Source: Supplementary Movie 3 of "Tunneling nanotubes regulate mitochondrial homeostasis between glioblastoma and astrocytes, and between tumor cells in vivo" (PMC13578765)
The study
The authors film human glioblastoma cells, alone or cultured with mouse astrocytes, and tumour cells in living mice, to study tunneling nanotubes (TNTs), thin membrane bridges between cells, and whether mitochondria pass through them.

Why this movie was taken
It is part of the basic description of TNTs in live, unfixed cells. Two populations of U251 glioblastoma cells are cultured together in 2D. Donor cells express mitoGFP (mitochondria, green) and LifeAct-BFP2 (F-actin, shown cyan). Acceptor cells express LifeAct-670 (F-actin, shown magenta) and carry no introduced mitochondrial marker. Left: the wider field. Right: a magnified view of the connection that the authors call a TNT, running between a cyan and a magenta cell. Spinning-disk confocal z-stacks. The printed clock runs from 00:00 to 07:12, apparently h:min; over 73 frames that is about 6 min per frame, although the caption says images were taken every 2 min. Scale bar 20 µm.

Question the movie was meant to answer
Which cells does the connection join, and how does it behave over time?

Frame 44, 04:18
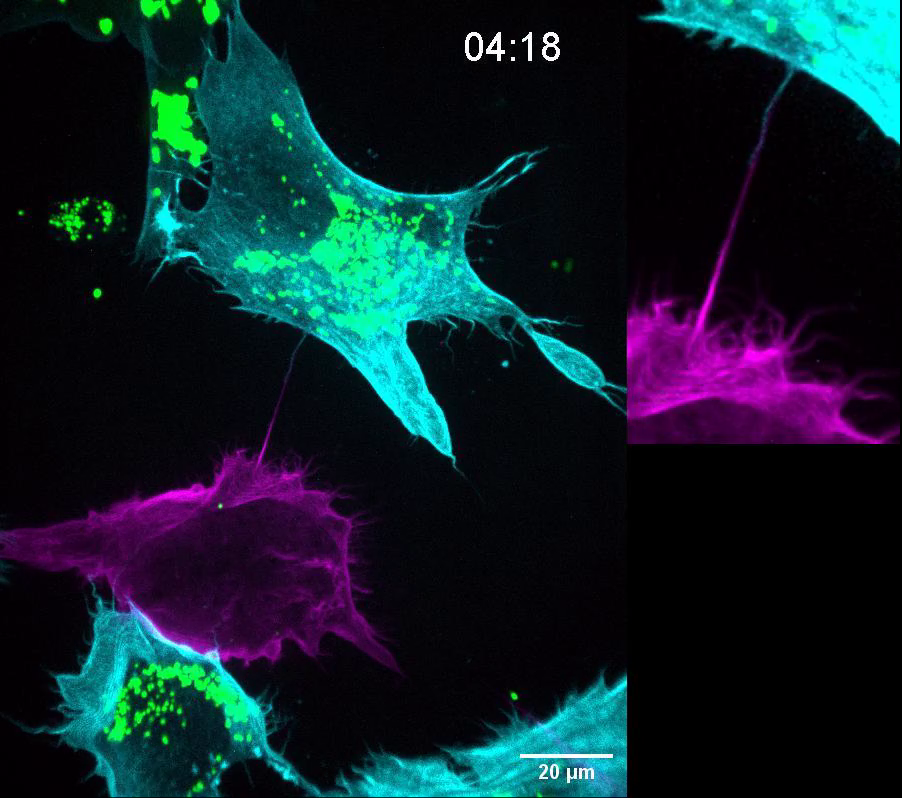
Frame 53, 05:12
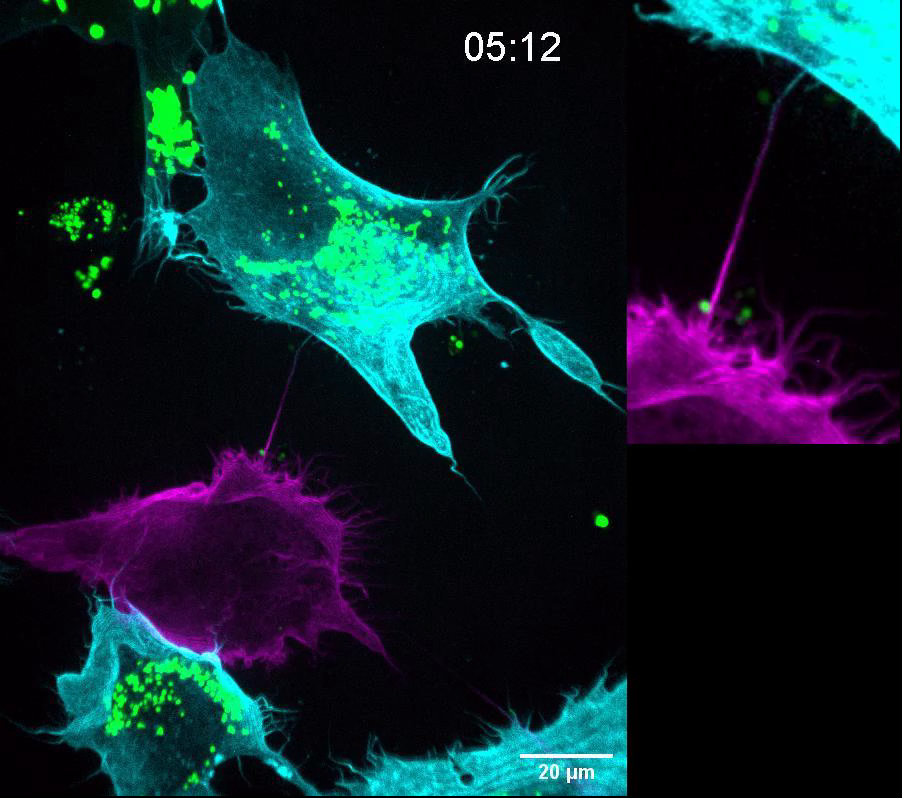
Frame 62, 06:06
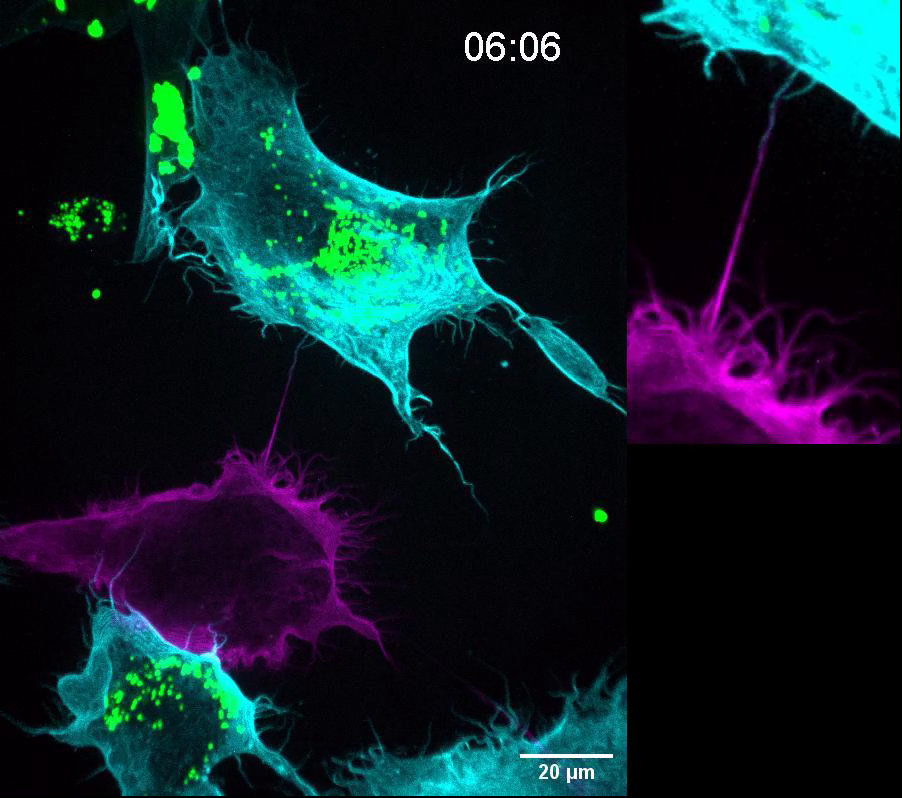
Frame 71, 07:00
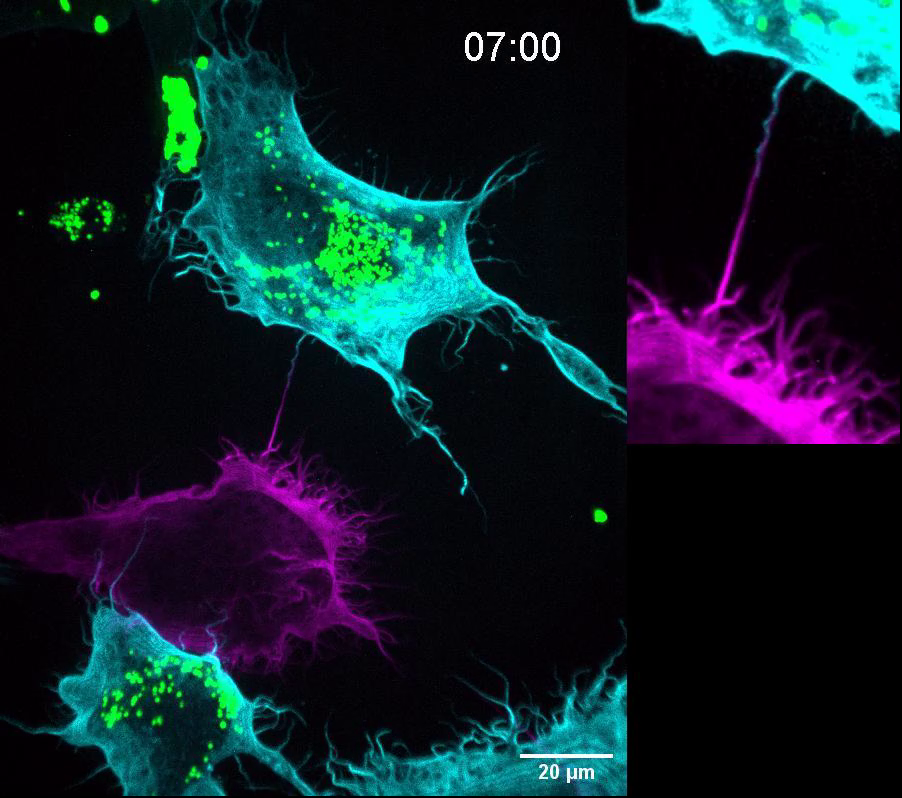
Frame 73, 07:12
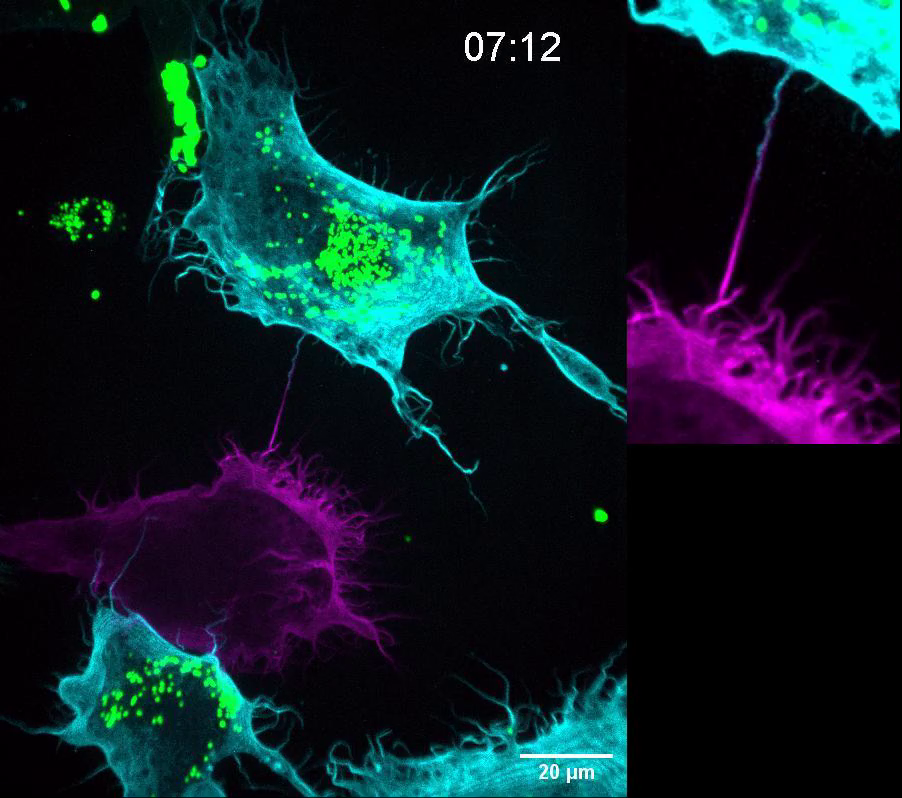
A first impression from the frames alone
Only the mixed-actin segment bends and becomes wavy, as two intertwined protrusions might. Seen: from about 03:54 the donor-side segment kinks about 5 µm from the donor, and from about 06:06 to 07:12 it undulates, while the acceptor-side shaft stays straight. The waviness is confined to where both LifeActs are present, and it persists while donor actin recovers, so loss of donor actin alone does not explain it. Established: in other cells paired filopodia have been described twisting around each other on the way to close-ended nanotubes, and filopodia can rotate and buckle. Inference: the undulation could be a donor filopodium wound around the acceptor's, or torsional buckling of one bundle. If so, it would favour two closed protrusions over a shared tube. A slack donor segment is the plain alternative.

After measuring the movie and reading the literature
One cell's strand ripples along another's straight strand
In one seven-hour thin bridge between two brain-tumour cells, the stretch carrying actin from both cells becomes wavy, but the ripple is mainly in one cell's actin, beside much straighter actin from the other cell, so in this stretch the two cells' actin appears to form two strands rather than one shared core.

What cannot be tested comes first. This is one bridge, shown as a compressed projection. Without raw z-stacks, electron microscopy or a test of cytosol passage, neither winding nor closed ends can be shown.

The bridge joins a donor cell (cyan actin) to an acceptor cell (magenta actin). The first reader saw its donor-side part become wavy while the rest stayed straight. That is real. Roughness of the donor-side line rises from 0.025 to 0.093 µm while the acceptor shaft stays at 0.014-0.028 µm. A bend is present from frame 40, and a regular train from frame 63 which drifts toward the donor. Its wavelength shortens from 4.9 to about 3.4 µm at nearly constant size.

Tracing the colours separately adds the informative point. In 12 of 12 frames from 62 to 73, donor actin swings more (0.20-0.26 µm) than acceptor actin beside it (0.05-0.13 µm), and the two move in phase. Simulated compression of coincident waves never made the acceptor line that straight, even with blurred or stale colour. Against this, the dimmer main panel shows little colour separation. Simulation shows it would lose a real one, so it neither confirms nor refutes. Frame 56, with few usable rows, goes the other way.

Two distinct actin bundles are therefore the better reading for this segment. Each colour also stays at background in the opposite cell body, within display limits. Whether the bundles have separate membranes is inferred. I favour buckling of the donor strand over winding, because the wavelength shortened like a concertina, the acceptor did not swing in antiphase and the offset is one-sided. Donor actin re-advanced from about 3 to 11 µm as the train formed, so growth along a stiffer neighbour is plausible, but cause is untested and slack may contribute.

The only other two-colour bridge opened, Movie 4, is straight, with colours meeting end to end and then parting. The wave is thus in 1 of 2.

The source uses Movie 3 only for lifetime and for showing that the cells are not daughters. It reports crossing iTNTs in U251 bundles without cell-of-origin colours. Supplementary Fig. 1 and main Fig. 1 were not available. Braided iTNTs and mutually twisted filopodia are known from neuronal cells, and helical buckling from single filopodia. The 2022 close-ended nanotube paper could not be read. What remains is a live two-colour case of a known kind, and a caution that one bridge called a TNT may partly be two neighbouring strands.

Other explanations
(1) Winding of donor round acceptor: fits the period and the donor-led wave; not distinguishable from a planar zigzag in projection; 30% given two bundles. (2) Slack alone: bridge length falls from about 31.9 to 28 µm (frames 61-70) but reads 31.5 at frame 73, and the endpoint is unreliable; it would not by itself leave the neighbouring acceptor strand straighter; may contribute. (3) Torsional buckling of one donor bundle: known in single filopodia; no rotation measured here; a subset of either wave class. (4) One membrane with two bundles, or an open tube with tightly bound probe: not excluded, 20%. (5) One shared bundle: disfavoured by separate lines, 10-15%. (6) Codec cause of the colour separation: simulated co-located waves never flatten the acceptor line to the observed level; JPEG-style, not the true H.264 stream; about 10%. (7) Drift or splice as cause of the wave: the only jump is at frames 18-19; about 1%.

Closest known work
Nearest opened: PMC6341166 (Sartori-Rupp 2019; passages). Same: apparent single TNTs are bundles of iTNTs, sometimes braided, with tips from opposite directions and N-cadherin threads; single filopodia can twist around each other. Differs: EM snapshots of neuronal cells, no cell-of-origin colours or time course. Left as new: live, two-colour view in one U251 bridge of a donor strand that advances and ripples beside a straighter acceptor strand. PMC8960877 (Leijnse 2022; passages): helical buckling and coiling of single LifeAct filopodia; no partner strand from another cell. PMC13232226 (2026 preprint; passages): thin actin-only bridges closed or unresolved. PMC13105407 (review; passages): closed and open iTNTs. PMC10711657 (passages): nothing on wound two-cell bridges in passages returned. PMC8967236 (Chang 2022, close-ended TNTs through mechanical deformation): not readable, known here only from its citation; it may already describe this.

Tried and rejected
Main panel as replicate of the colour separation: uninformative; it replicates only the donor wave (r 0.97-0.99). Length as a slack measure: endpoint unreliable. Equal mutual double helix: not supported. Crest brightness to tell helix from zigzag: inconsistent between frames. Whole-bridge waviness: excluded by the shaft control. A second donor filopodium touching the kink in frames 60-67 was seen; no causal role tested.

